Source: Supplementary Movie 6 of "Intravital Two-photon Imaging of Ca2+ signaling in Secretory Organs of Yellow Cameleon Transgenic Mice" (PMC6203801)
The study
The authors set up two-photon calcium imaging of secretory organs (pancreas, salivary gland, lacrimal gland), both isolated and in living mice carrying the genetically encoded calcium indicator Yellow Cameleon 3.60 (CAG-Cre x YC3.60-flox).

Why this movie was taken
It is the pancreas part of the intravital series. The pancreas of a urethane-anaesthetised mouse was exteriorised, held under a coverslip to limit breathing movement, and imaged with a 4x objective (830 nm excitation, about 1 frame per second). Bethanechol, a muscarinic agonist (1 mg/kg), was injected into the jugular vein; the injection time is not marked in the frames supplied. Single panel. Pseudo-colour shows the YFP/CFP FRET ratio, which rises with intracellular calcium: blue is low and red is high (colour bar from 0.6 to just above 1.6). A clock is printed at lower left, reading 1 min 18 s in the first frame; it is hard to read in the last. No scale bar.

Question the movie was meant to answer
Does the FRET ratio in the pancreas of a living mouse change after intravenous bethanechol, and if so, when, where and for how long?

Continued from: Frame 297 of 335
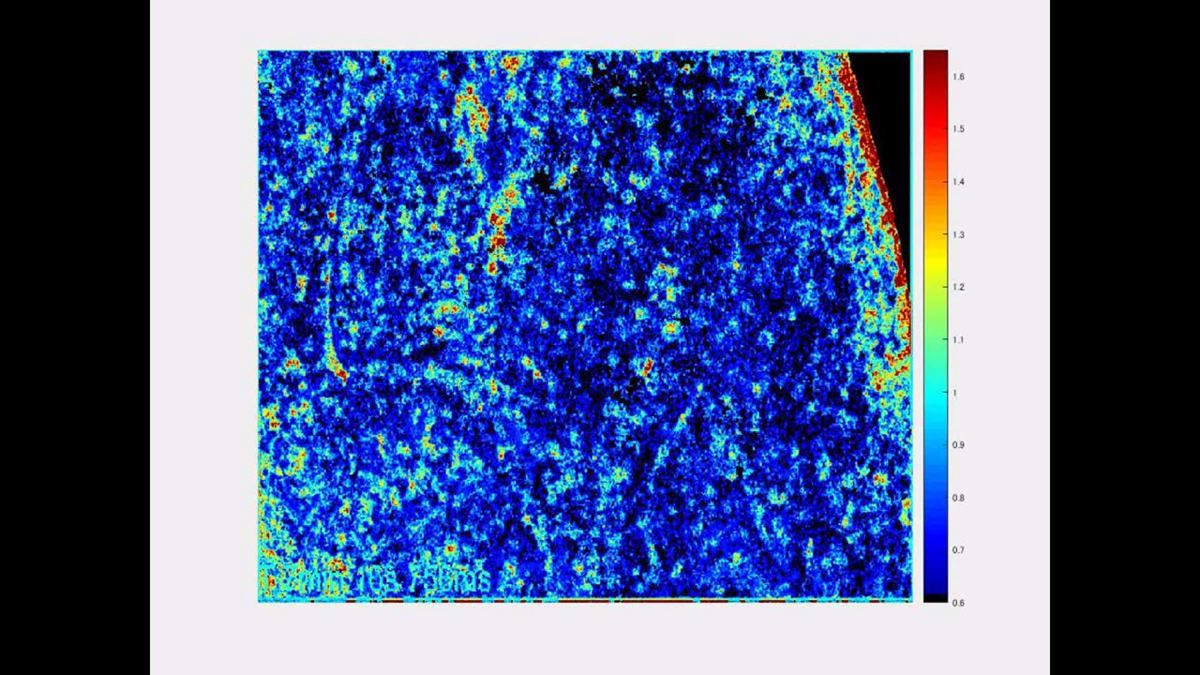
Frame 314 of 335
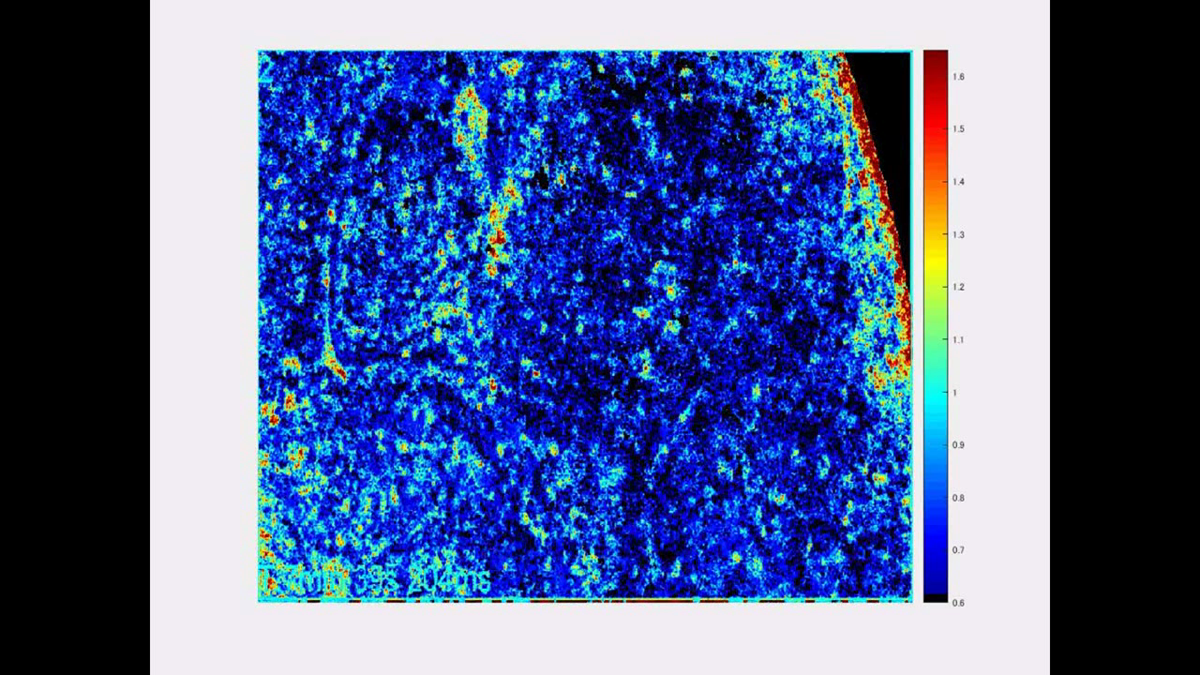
The pancreas is close to resting calcium at 7 min 39 s, three minutes after the bethanechol label, with most of the parenchyma at about 0.6 to 0.9 and no second coordinated wave. The mean ratio is still falling slowly, to about 0.73, leaving roughly a tenth of the original rise. In most acini SERCA and plasma-membrane pumps have probably almost caught up with calcium leak and entry, with the muscarinic drive now too weak to show as more than this residue.

The small central spots hold their positions through 7 min 28 s, then dim together at 7 min 39 s, the brightest falling to near 1.2. Late calcium clearance in a few slow acini is likely to contribute, because these sites have fallen from above 1.5 at the peak, though a slight focal shift or bleaching could add to the drop. Nothing reads below its pre-drug level, so there is no undershoot.

The strip beside the upper cleft keeps a ratio of about 1.1, above its pre-drug 0.95. Part of its height is a fixed tissue difference, and part may be response not yet cleared.

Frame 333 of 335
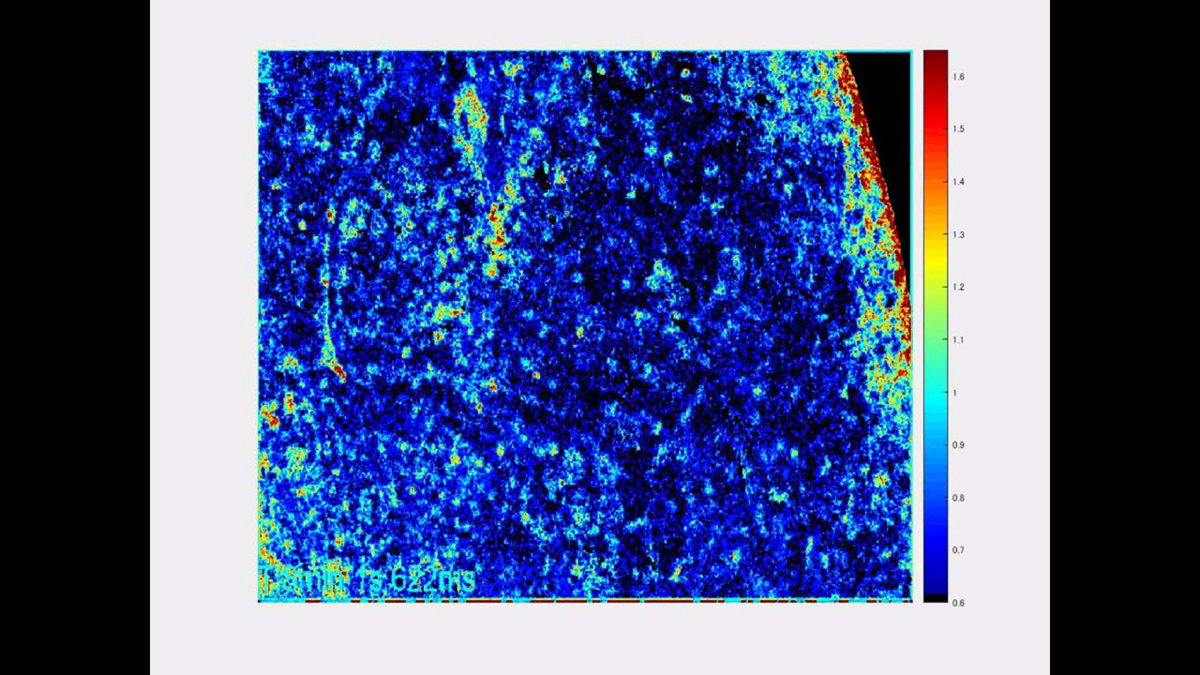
The pancreas ends the movie almost at resting calcium, about 3 min 20 s after the bethanechol label, with most of the parenchyma at 0.6 to 0.9, a mean ratio of about 0.71 and no second wave. The partly legible clock fits 8 min 1 s.

The small central spots weaken over two time points to about 1, the level they had before the drug. A low-signal gap beside them remains visible, so defocus explains this fading poorly; slow calcium clearance is more likely, with bleaching a possible contributor. The oblique strand stays faint, well below its level during the response.

Overall, this movie shows one nearly gland-wide, uneven calcium rise. It is first seen about 22 s after the label, stays above half of its peak for roughly 50 s, and then declines slowly for the remaining two minutes. Acinar muscarinic signalling probably dominates, and pumps then restore resting calcium as the drive wanes. Secretion itself is not visible, and 11 s sampling cannot exclude faster oscillations within the response.

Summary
In pancreatic acinar cells, muscarinic M3 and M1 receptors drive IP3 production, which releases calcium from the endoplasmic reticulum. Calcium triggers enzyme and fluid secretion, and pumps then restore the resting level. From 1 min 18 s to 4 min 51 s, the living pancreas stayed mostly at YC3.60 ratios of 0.6 to 0.9, with isolated, non-spreading spots and almost no sideways movement. The bethanechol label appeared at 4 min 39 s. At about 5 min 2 s, some 22 s later, two-thirds of the parenchyma had risen, and by 5 min 24 s about 95% had; the mean ratio went from about 0.7 to 1.16, with one-sixth of the tissue above 1.5 (later times count 11 s steps where the clock is unclear). The peak held to 5 min 36 s. Half the rise was gone by about 5 min 55 s, but a third remained at 6 min 20 s, a fifth at 6 min 43 s and about 6% at 8 min 1 s, with no second wave. The gland slid toward its free margin by about 6% of the field width during the rise and stayed there. Acinar cells probably dominate, but cell types and secretion were not resolved.

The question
Yes: the FRET ratio rises after intravenous bethanechol. Frames 173 and 192 show no response, frame 210 shows the widespread rise, and frames 225 to 333 show recovery. The rise is first seen about 22 s after the label, peaks 45 to 56 s after it, stays above half of its peak for roughly 50 s, and has a slow tail of at least two minutes. Its first step came before the gland moved appreciably, so movement did not create it. The movie answers "when" and "how long" within 11 s sampling. For "where", nearly all of the visible parenchyma responds, unevenly, but single cells are unresolved. One animal without a vehicle injection or atropine block cannot prove muscarinic causation, and the ratio images cannot confirm opposite YFP and CFP changes.

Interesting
1. Recovery is patchy. Followed as fixed pieces of tissue, lobules near and far from the margin fall at similar average rates, but a compact cluster and small central spots stay high for a minute or more longer, then return to their pre-drug levels. They could be slow acini or islet cells; confidence is moderate that they are late responders and low on their identity. Islet and acinar markers, with faster imaging at higher magnification, would tell them apart.

2. The fast fall gives way to a slow tail rather than a steady plateau, although bethanechol resists cholinesterase. Bolus dilution, desensitisation or limited store-operated entry could explain this. In the study's salivary-gland movie, about a third of the rise still seems present two and a half minutes after the peak, against under a tenth here, so drug clearance from blood may not be the whole story; that comparison is rough. Constant infusion, then a repeat dose, would separate clearance from desensitisation; Orai1 inhibition would test entry.

3. After allowing for the gland's slide, a narrow high-ratio strand runs alongside what was a dark cleft (frames 1, 260 and 333), and stays raised after nearby tissue recovers. It could be a responding duct or vessel, or a structure brought into focus; confidence is low. The salivary and lacrimal glands also move after bethanechol in their movies, so gut contraction alone may not explain the slide; altered breathing or handling at injection are alternatives. Volumetric imaging with duct and vessel markers and a calcium-insensitive reference would test this.

